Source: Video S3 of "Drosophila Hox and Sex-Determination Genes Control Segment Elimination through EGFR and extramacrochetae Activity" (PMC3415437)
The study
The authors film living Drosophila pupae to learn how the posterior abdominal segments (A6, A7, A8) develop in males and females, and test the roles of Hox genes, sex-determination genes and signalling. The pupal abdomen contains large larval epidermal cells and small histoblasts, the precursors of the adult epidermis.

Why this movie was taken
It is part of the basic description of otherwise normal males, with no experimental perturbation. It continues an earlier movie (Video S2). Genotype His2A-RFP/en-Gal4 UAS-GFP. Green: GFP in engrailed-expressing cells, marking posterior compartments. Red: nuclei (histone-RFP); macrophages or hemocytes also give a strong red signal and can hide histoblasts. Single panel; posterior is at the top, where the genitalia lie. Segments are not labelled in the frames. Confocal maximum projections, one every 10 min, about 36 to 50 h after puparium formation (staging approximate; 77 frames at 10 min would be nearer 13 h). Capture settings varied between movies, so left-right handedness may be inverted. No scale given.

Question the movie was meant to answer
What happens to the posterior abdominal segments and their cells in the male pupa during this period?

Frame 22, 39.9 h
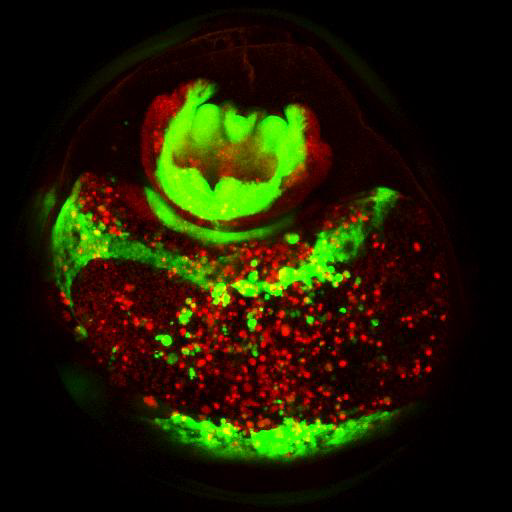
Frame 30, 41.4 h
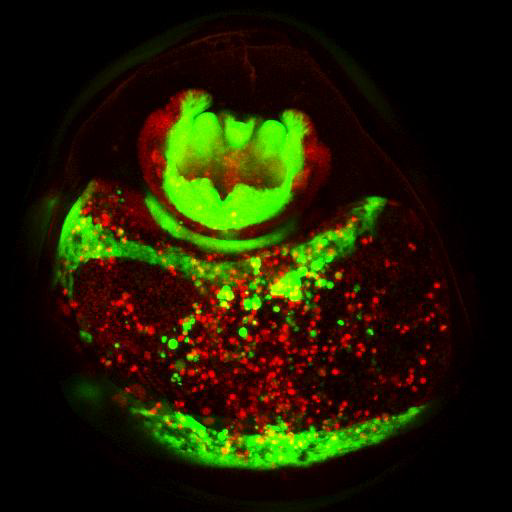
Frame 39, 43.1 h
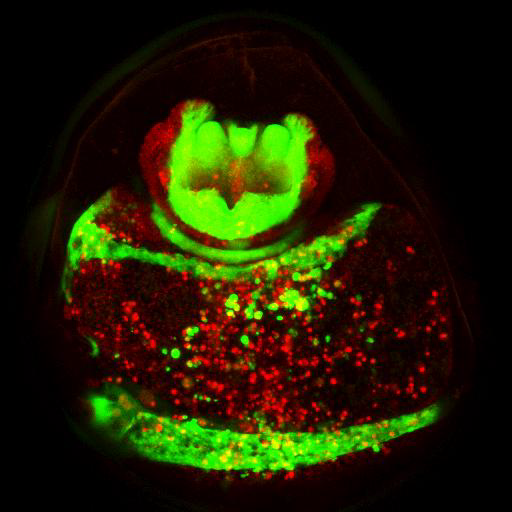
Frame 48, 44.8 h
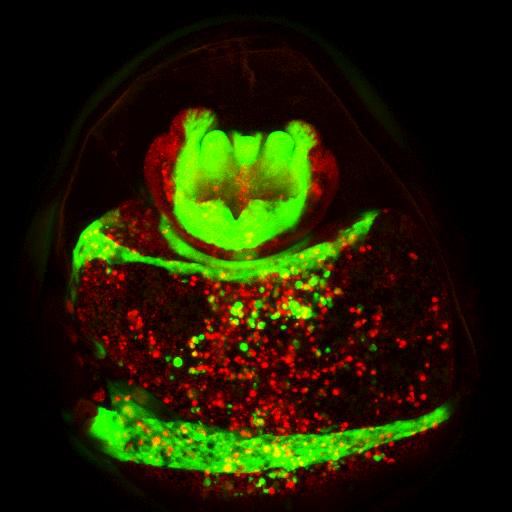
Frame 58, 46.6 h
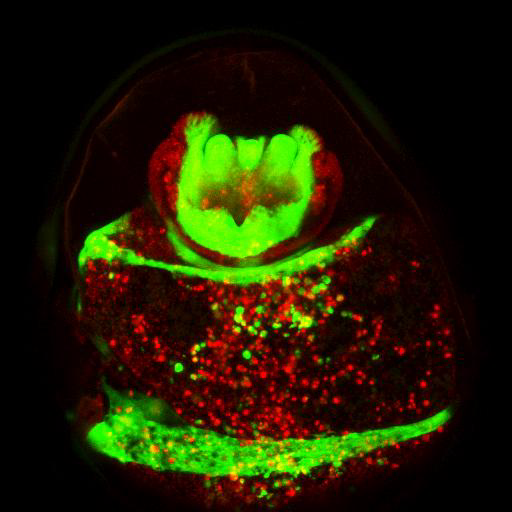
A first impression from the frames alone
The surviving A7 wedge is enclosed by two engrailed-positive arms that join laterally. Seen: from about 39.9 h the wedge is bounded in front by the presumed A6 posterior strip and on its outer, posterior side by a second GFP-positive arm. The arms meet at a lateral corner that tightens to 50 h. The notes do not explain the second arm. Inference: it may be A7 posterior histoblasts that have joined the A6 posterior compartment laterally, leaving A7 anterior cells in a closed pocket. Unequal merging could then explain the flank difference. Alternatively, one A6 compartment curves over the side of the body, or the arm is pleural tissue.

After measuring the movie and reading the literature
Forked green band brackets dwindling A7 on one flank
On one side of one male fly pupa the band of engrailed-positive cells forks around the last patch of the vanishing seventh segment; the fork was already there near the start of the film, and it may simply be the side edge of the sixth-segment band, though a fusion with seventh-segment cells could not be tested.

Male flies lose abdominal segment A7 in the pupa: its histoblasts leave the surface and the posterior compartment of A6 (A6p, engrailed-positive) comes to meet the genitalia. The first reader saw, on the flank where A7 lasts longest, a second engrailed-positive arm joining A6p at a lateral corner, and suggested that A7 posterior cells had joined A6p and shut A7 anterior cells in a pocket.

The decisive tests (flank z-stacks, an A7 lineage label) cannot be run here, so the cause is untested.

The fork is real, on one of two flanks of one pupa. Its tip moves from (78,181) at frame 22 to (132,222) at frame 76 as A7 shrinks. Three details change its meaning. The arm is already connected to A6p at every threshold by frame 5, so no joining is seen at 39.9 h, although one before filming is possible. The corner is three-way, with a second arm running forward along the flank. The wedge stays open towards the genitalia. The right flank has a single band, as do both flanks in the wild-type S12 and the emc mutant S13.

S2, an earlier movie, shows a comparable hook forming on one flank. It grows from the lateral A6p patch while the A7p stream is still 32-44 px away (frames 18-28). A7p fragments touch the patch only from frames 30-36. This favours the side of A6p curving around the tapering body over a merger with A7p. But it is one flank, a projection, and possibly another animal, and the separation at frames 6-8 was smaller.

The merger idea keeps some support from a Fab7 male (S6), where two posterior compartments converge laterally on one of two flanks: on the left the largest step linking their nuclei falls from about 80 to 10-20 px, unevenly, while on the right about 44 px remains. Compaction of the shrinking tissue could produce this without any junction. New engrailed expression in A7 anterior cells, which the paper credits to Wang et al. 2011, is also open; that paper could not be read.

The source paper prints the fork in Fig. 2B-B''' but labels A6p only on the other flank and does not discuss it. The nearest paper opened is therefore the source itself; what is new is the noticed arm, not a mechanism. My reading: a real, one-sided feature of modest interest, most likely lateral A6p anatomy seen edge-on (about 50%), with A7p joining about 22%.

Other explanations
A7p histoblasts joined to A6p laterally (first reader), about 22%. For: late A7p fragments touch A6p in S2; in S6 two successive posterior bands approach laterally, the largest nucleus-to-nucleus step linking them on the left being 77-82 px at frame 12, 24-27 at frame 44, 33-38 at 60 and 10-20 at 76-84. Against: on the right the step falls only from 100-109 to about 44, so no full join (1 of 2 flanks); the left fall is not steady (24 at frame 44, 37 at 48), frame 8 gave 8-12 px because both seeds fell in one cluster, and the separation of the seeds itself shrank from 128 to 49 px, so compaction alone could do it. The S2 projection precedes A7p contact.
De novo engrailed in A7a rim histoblasts, about 18%. For: source paper cites this from its ref. 15; ragged inner margin with scattered GFP cells in frames 1-11. Against: brightening comes with sharpening, so focus or depth explains it equally.
Separate ventral/pleural or spiracle tissue overlapping in projection, about 10%. For: spreads both ways along the silhouette. Against: connected to A6p in the masks, though a projection cannot prove contact.
The left A5p offshoot (frames 36-64) is not an equivalent: large larval-type nuclei, gone by frames 70-76.

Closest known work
Nearest opened: PMC3415437, the source paper. Same movie and fork, printed in Fig. 2B; what is left as new is only noticing the one-sided outer arm and asking its origin. PMC4207640 (opened, passages): Hox expression in A6/A7 histoblasts; no such arm in the passages read. PMC3131337, Wang et al. 2011 (not opened, not in the open collection): according to the source paper reports de novo en in A7a cells becoming A6p; may already explain the arm. PMC2882433 (abstract opening only): embryonic anterior cells switch on Engrailed and cross the segment boundary. PMC7729853 (abstract opening only): straightening of the pupal abdominal A/P boundary, no segment loss.

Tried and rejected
Arms meeting at 39.9 h: rejected, connected at all thresholds by frame 5. Splice or repeated-frame artefact: rejected. Closed pocket: rejected by eye. General feature of normal males: not supported, no fork in S12. A5p serial equivalent: rejected. Automatic tracking failed where it merged with the genital plate; S2 separations outside frames 18-28 depend on the fragment picked, and before frame 22 (threshold 35) the A7p component is fused with other green tissue, making those values the nearest distance to any of it. Same animal in S2 and S3: not tested.

